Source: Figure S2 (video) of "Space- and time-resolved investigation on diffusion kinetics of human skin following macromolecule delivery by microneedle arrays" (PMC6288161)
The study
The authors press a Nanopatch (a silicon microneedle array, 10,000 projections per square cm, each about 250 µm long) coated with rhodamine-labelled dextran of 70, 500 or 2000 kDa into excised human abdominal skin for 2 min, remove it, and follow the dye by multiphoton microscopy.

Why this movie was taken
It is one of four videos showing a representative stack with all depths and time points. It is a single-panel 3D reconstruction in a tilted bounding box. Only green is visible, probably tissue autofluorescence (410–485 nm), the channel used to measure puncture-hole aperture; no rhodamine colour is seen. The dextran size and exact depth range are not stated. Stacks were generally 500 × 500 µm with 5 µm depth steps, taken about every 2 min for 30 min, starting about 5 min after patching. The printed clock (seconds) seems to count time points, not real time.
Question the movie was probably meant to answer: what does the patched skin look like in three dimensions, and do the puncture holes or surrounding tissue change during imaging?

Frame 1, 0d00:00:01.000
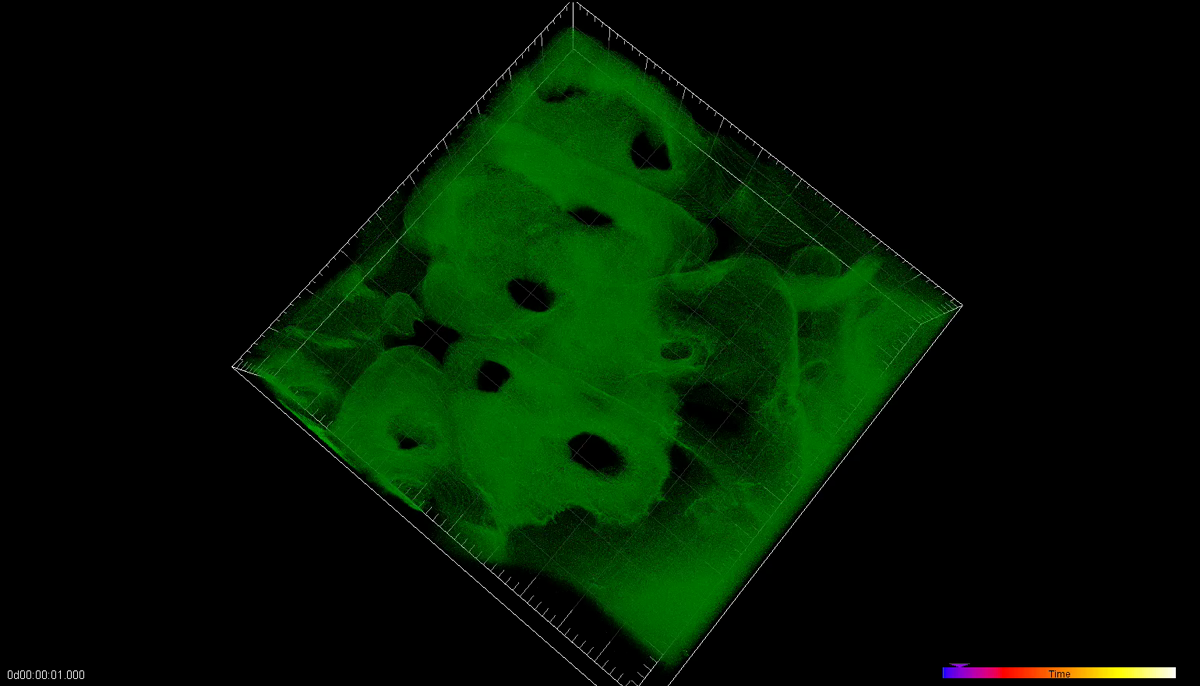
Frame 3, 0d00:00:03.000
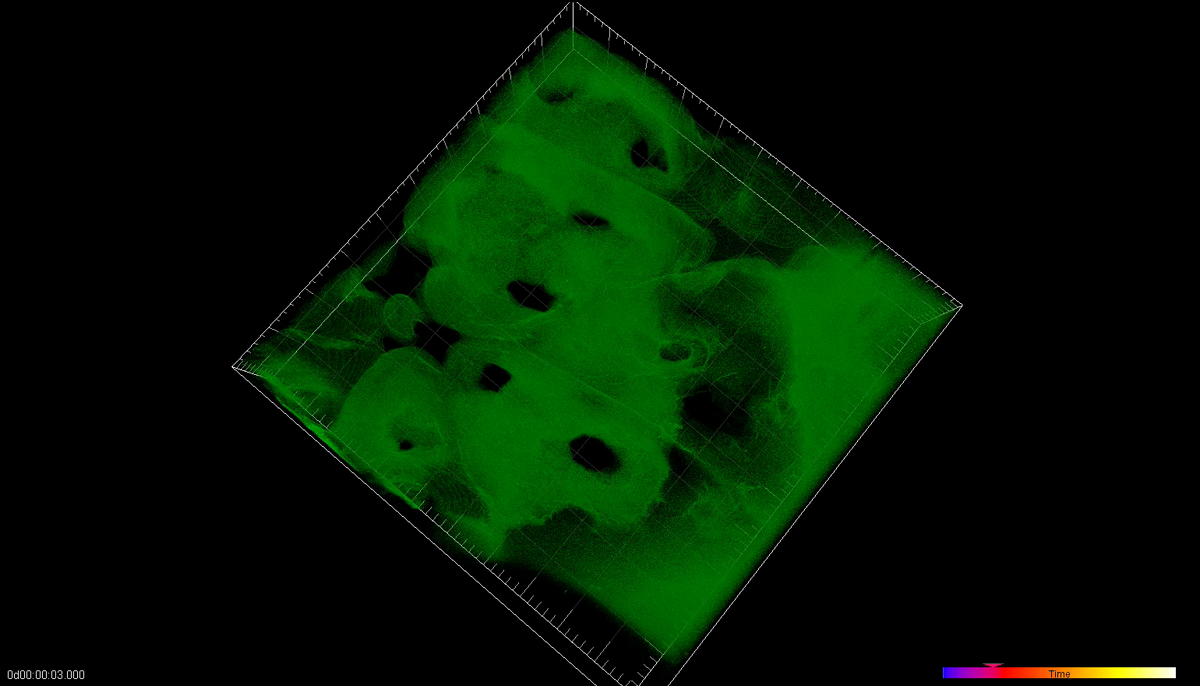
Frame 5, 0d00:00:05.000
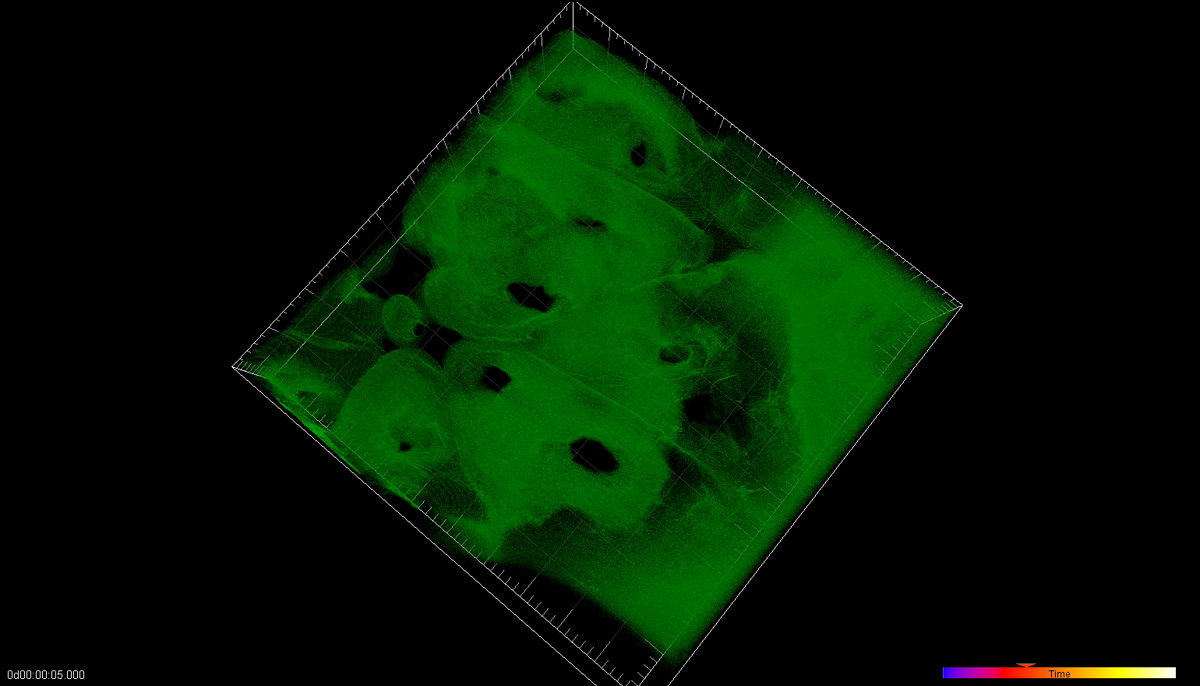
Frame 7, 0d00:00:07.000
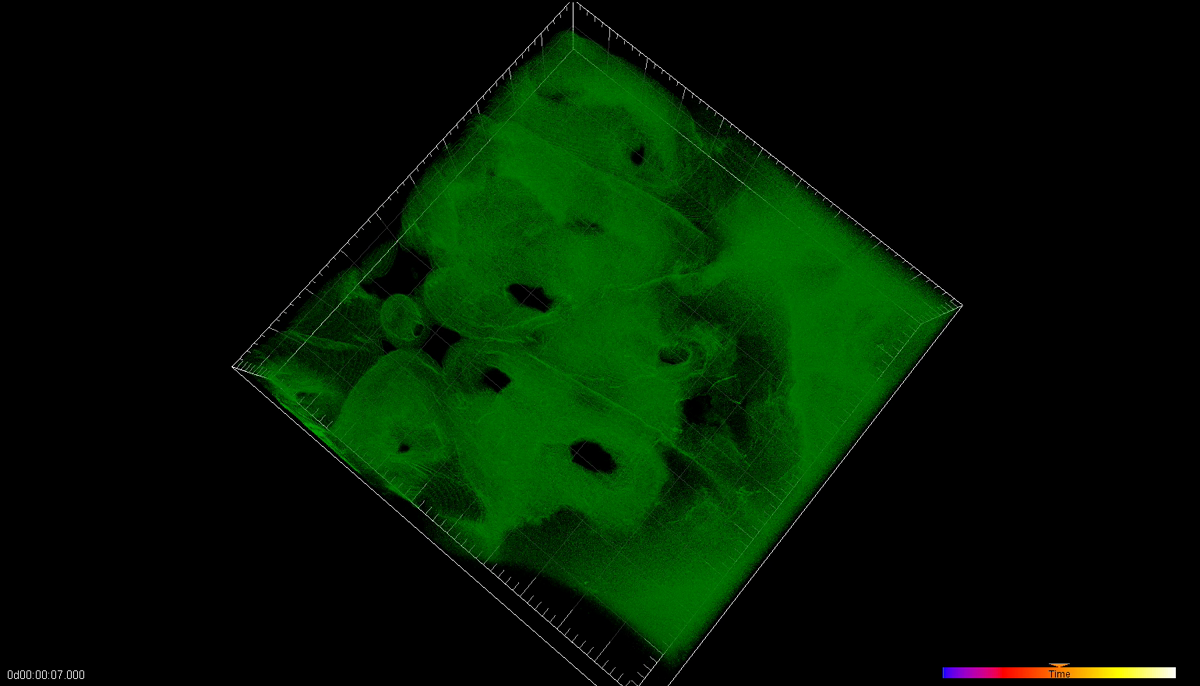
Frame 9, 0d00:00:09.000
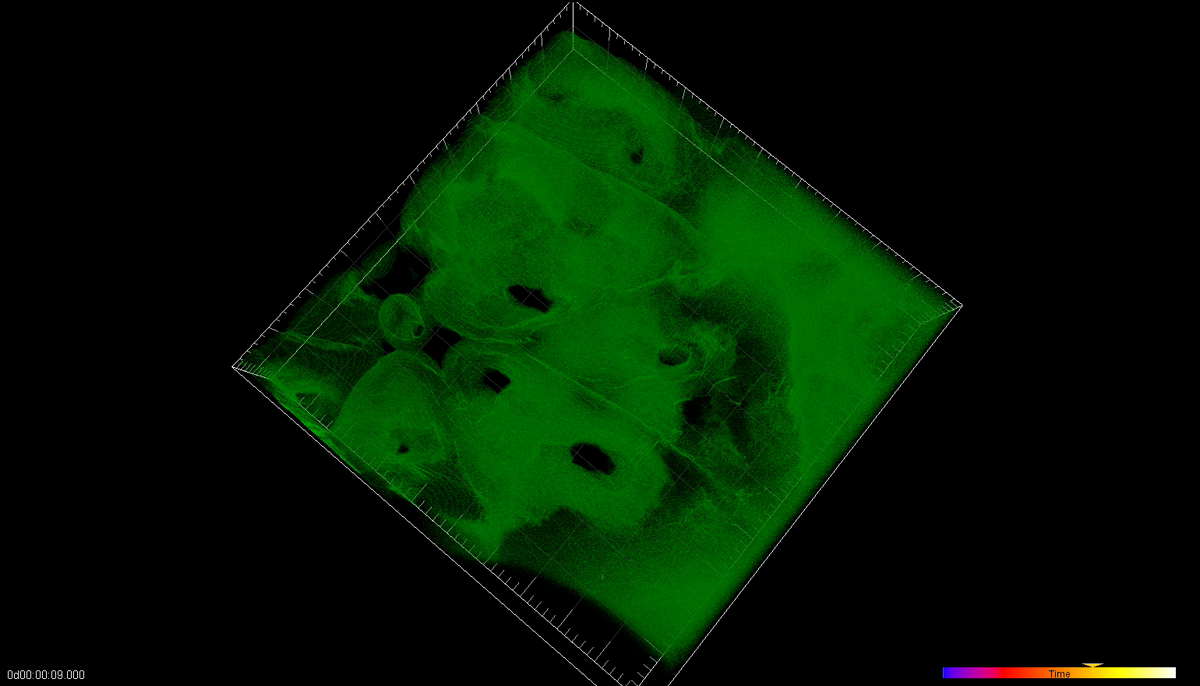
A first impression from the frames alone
The late dim oval patch appears where a rounded dome was buried early on. Seen: in frames 1-3 a small rounded dome outlined by a bright arc sits at the edge of the advancing sheet and is then lost. From about frames 5-6 a faint oval appears in the sheet at nearly the same place relative to the box, and by frames 12-14 it is a distinct dim patch. The notes treat the two as unrelated. Inference: the dome probably did not vanish. Its bright keratin cap may have risen out of the imaged depth, so that its dimmer interior (viable epidermis) is now cut across. It could also be a buried structure that attenuates or lacks signal. The first reading favours rising tissue over fluid filling a hollow.

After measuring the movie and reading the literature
Buried skin bump returns as a dim patch
In one skin sample, a small round bump in a furrow was hidden by a spreading smooth glow and then showed through it at the same place as a dim oval, probably without having left the imaged depth.

The decisive test, the bump's apex depth in raw slices over time, could not be run: only rendered projections are available. The evidence is one bump in one stack.

Microneedle-patched skin has plateaus, carrying the punctures, and furrows that collect dissolved coating. On one furrow flank a rounded bump about 40 µm across is visible at the first three time points. A smooth green sheet then covers it, and a dim oval emerges. Are these one object, and did it rise out of the imaged depth?

The observation is real. The bump is lost by t4; from t5 to t14 the oval's interior falls from near parity to 0.86 of its surround. It is dimmer than every control ellipse placed in the sheet, in both green views.

All four movies show one stack in two colours and different views, so I fitted each rendering box as a camera and triangulated. Bump and oval coincide laterally within about 10 µm. While green shows only sheet, red shows a dye-poor round body with a dye-lined rim at that position. Identity is well supported.

The proposed rise is not well supported, but is not excluded. Against it, the dye-lined rim lies at 57-70 µm at all six times fitted from t5, the textured hump beside the bump stays near 90 µm until covered, and six landmarks show no common rise: four end 5-13 µm deeper, two 2-6 µm shallower. For it, two of eight nearby sites rise by more than 20 µm over t0-t4, high-pass fits place the oval near the face, and one estimate has the bump rising, with wide errors.

The sheet spreads where rhodamine falls (pixelwise r=0.85), but red follows green by about three time points and the fronts can differ by up to about 90 µm. That furrow fluid, or clearing dye, produces the sheet is therefore inference; its composition is untested. The bump may be skin, debris or a bubble; Fig. 4b shows a bubble-like void in another flooded furrow.

The source paper mentions flooded furrows but not this bump or sheet. What remains is mainly a caution for this stack: a structure can seem to vanish in a projection when something brighter covers it. Green and red depth profiles at X,Y = (457,369) would settle it.

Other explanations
A. First reader: cap rose through the first slice and its interior is cut (about 25%). For: dome depth 82, 52, 38, 25 over t0-t3; crest arc 112 to 70 and collar 75 to 52 over t0-t4; high-pass patch depths mostly 5-27. Against: red rim at 57-70 at t5-t14; textured hump beside the dome 90 at t0, 90 at t4, 87 at t6; 6 landmarks with no common rise; main patch fit mid-stack (NCC 0.88 versus 0.68 at the face), though a full-depth dim column could also centre mid-stack. B. Different object under the same identity: bubble or attenuator rather than skin (about 15%). For: Fig. 4b has a round dark void in a flooded furrow that shrinks between 5 and 23 min. Against: textured interior, dye-lined rim, persists through all 15 time points. C. Two unrelated objects overlapping (about 10%). Against: checks. D. Noise, compression or display scaling (<3%): smooth trend over 10 time points in both views, control ellipses. A and B are not exclusive of the identity claim, so the figures do not sum to 100.

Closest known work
PMC6288161 (opened; source): same specimen, mentions and shows flooded furrows (Fig. 4). What is left as new: following one bump through the flooding and matching it to the late oval in both colours. PMC7075281 (opened, passages): microneedle channels in ex vivo pig skin by OCT and multiphoton, indentations shallower at 4 h and nearly resealed at 24 h, nanoparticles lodging in furrows; differs in species, timescale and subject. PMC8229638 and PMC5691061 (search results only, not opened): stratum corneum swelling and hydration, relevant only if the surface swells. In 5 searches nothing on a furrow bump masked then re-emerging.

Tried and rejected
Dense plane-sweep depth maps: unreliable in smooth areas and at edges. Depth of the featureless sheet: no texture to match, not measured. High-pass depth fits of dome and patch: scattered (dome -8 to 87, patch mostly 5-27, NCC up to 0.69) and they put the visible dome near zero at t0, so not relied on, but they count against the mid-stack reading. First ellipse fit gave no output; the shorter rerun hit its size limit, so only centres are used. Cross-time control (patch S2 t14 against S4 t2) gave 45 µm, NCC 0.58: consistent with one object, not proof. Other faint dim spots in the sheet were not tested against earlier structures.

